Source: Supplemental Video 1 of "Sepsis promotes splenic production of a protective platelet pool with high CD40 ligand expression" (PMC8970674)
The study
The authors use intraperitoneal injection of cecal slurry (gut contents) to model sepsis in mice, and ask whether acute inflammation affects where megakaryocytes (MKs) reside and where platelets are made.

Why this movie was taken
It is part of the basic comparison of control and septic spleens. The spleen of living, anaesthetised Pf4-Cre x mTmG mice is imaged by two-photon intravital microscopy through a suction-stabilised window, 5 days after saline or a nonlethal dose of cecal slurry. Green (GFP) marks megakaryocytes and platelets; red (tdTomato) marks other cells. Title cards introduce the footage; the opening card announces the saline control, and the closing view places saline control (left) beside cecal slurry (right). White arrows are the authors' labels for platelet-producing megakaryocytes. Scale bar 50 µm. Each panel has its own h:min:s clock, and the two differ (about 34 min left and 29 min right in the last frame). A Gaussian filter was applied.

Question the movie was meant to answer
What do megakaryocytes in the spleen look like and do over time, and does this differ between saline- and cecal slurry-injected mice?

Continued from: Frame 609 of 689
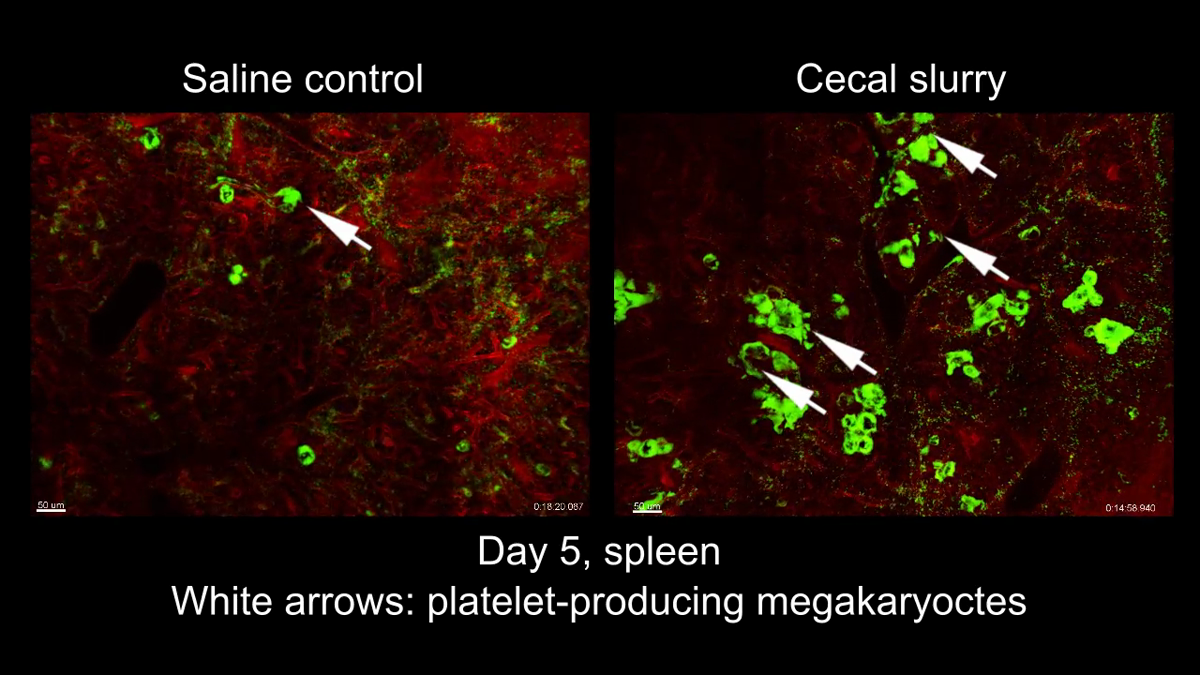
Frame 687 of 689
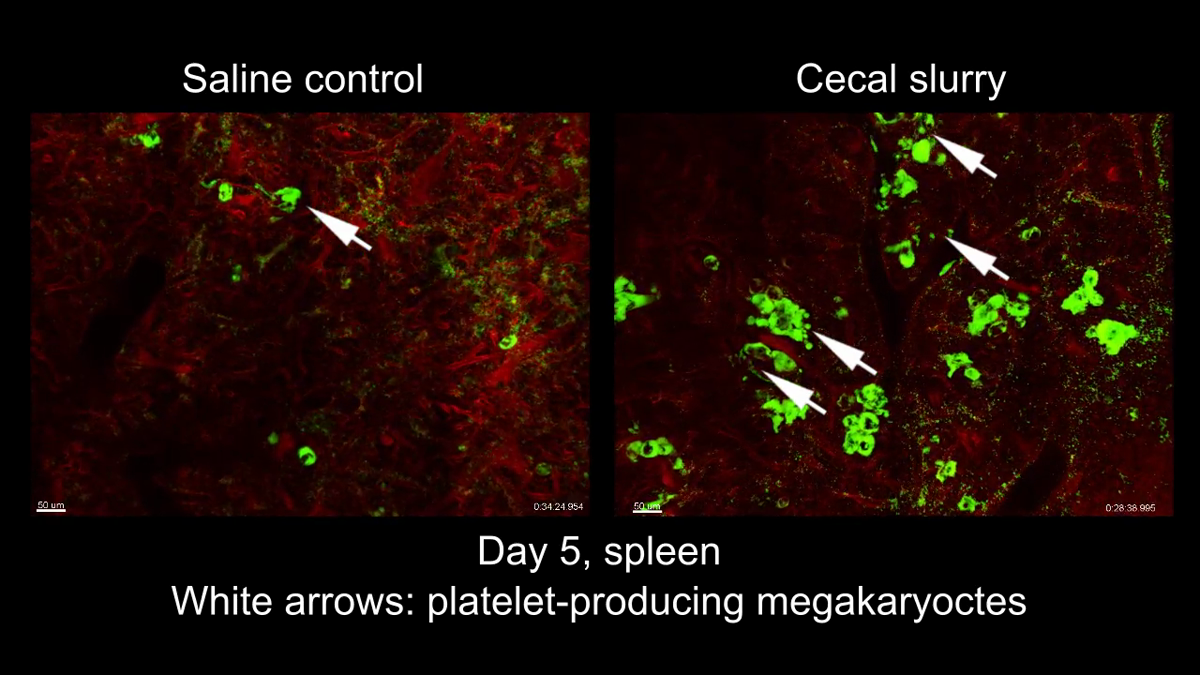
The control megakaryocyte passes its proplatelet's contents outward and then probably sheds much of them. In this replay, the GFP-rich distal membrane sits above and beyond the neighbouring cell, its last visible strand to the parent thinning to a faint tail by about 29 minutes. Two distal segments then separate, and at 32-33 minutes one disappears while a curled piece remains a little farther out. Distal GFP drops by more than half as both cell bodies keep their signal, which focal drift alone explains poorly. Flow probably took the missing segment, but the remaining piece stays near the wall, so a strand out of focus could still tether it. The paired small bodies dim mostly before this drop, showing that some drift persists.

Septic megakaryocytes change mainly at their margins: the large clusters hold position, the marked stub does not regrow, and the mass on the channel wall dwindles as strands at the fork repeatedly stretch into the lumen and vanish. Across these two fields, sepsis therefore goes with many more, clustered megakaryocytes and more candidate release sites, while greater output per cell remains unproven.

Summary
The spleen houses megakaryocytes, whose GFP-labelled membrane supplies proplatelets and platelets, amid tdTomato-positive stroma. In the saline control, five large cells are scattered and stay anchored. One extends paired processes, gaining about 60 µm in the first 6-7 minutes, and then loads GFP-rich membrane distally. The connecting strands thin away by about 29 minutes. At 32-33 minutes distal GFP falls by more than half while the cell bodies keep their signal, so a fragment was probably released; a curled piece stays behind.

Five days after cecal slurry, dozens of GFP-positive cells cover roughly nine times the area, mostly in touching clusters that hold position for about 30 minutes without visible division. One cluster's long strand draws back into a stub and knobs by about 12 minutes. At a vessel-like channel, strands about 60 µm long stretch into the lumen at 13 and 16 minutes and largely vanish within one scan, while the GFP-positive mass upstream dwindles. This looks like repeated shedding, although slight depth drift contributes. Inflammatory signals probably expanded the lineage before imaging began. Platelet-sized specks rearrange in both spleens, but their origin cannot be traced.

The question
The movie answers partly. It clearly shows more megakaryocytes in the septic field, clustered instead of scattered (frames 91 and 345; side by side in 521 and 687). In both spleens cell bodies stay put while margins and processes change. The control's best example is the extending, loading and then partly lost proplatelet (frames 91-255); the septic spleen's is the channel strand that breaks, stretches and disappears, then recurs (frames 345-517). The authors mark one producing cell in the control and four sites after cecal slurry. One field per condition, without fragments followed downstream, cannot establish faster output per cell or where the extra cells came from. A companion movie of a septic spleen given a control antibody also shows many megakaryocytes, partly clustered, and its anti-IL-3 counterpart shows few, again in single fields.

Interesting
1. Septic megakaryocytes touch in groups, many 25-35 µm across with dark centres, much like the rounder control cells. This could mean local progenitor expansion or settling in a shared niche. The clustering is clear; its cause is a guess. Multicolour lineage tracing would show whether clusters are clonal, while EdU and ploidy measurements would test recent division and maturity.

2. Processes end in different ways. The control one elongates, loads and loses its end; the septic channel strand breaks and is lost repeatedly; the septic cluster strand retracts. Retraction need not be a septic effect, since marrow protrusions also extend and retract [PMC6211653]. Whether a process lies in flowing blood may decide its fate. Confidence is low with so few strands. Deeper, faster z-stacks with a microtubule reporter and a flow tracer would test this.

3. A GFP-positive piece on the channel's side branch persists, moving some 25 µm toward the fork, withdrawing and advancing again, too slowly for free blood transport. It could be a fragment tethered to the wall or a crawling Pf4-Cre-recombined leukocyte. Confidence in its slow movement is moderate, in its identity low. Intravenous dextran plus CD41 and CD45 antibodies would locate the lumen and identify it.

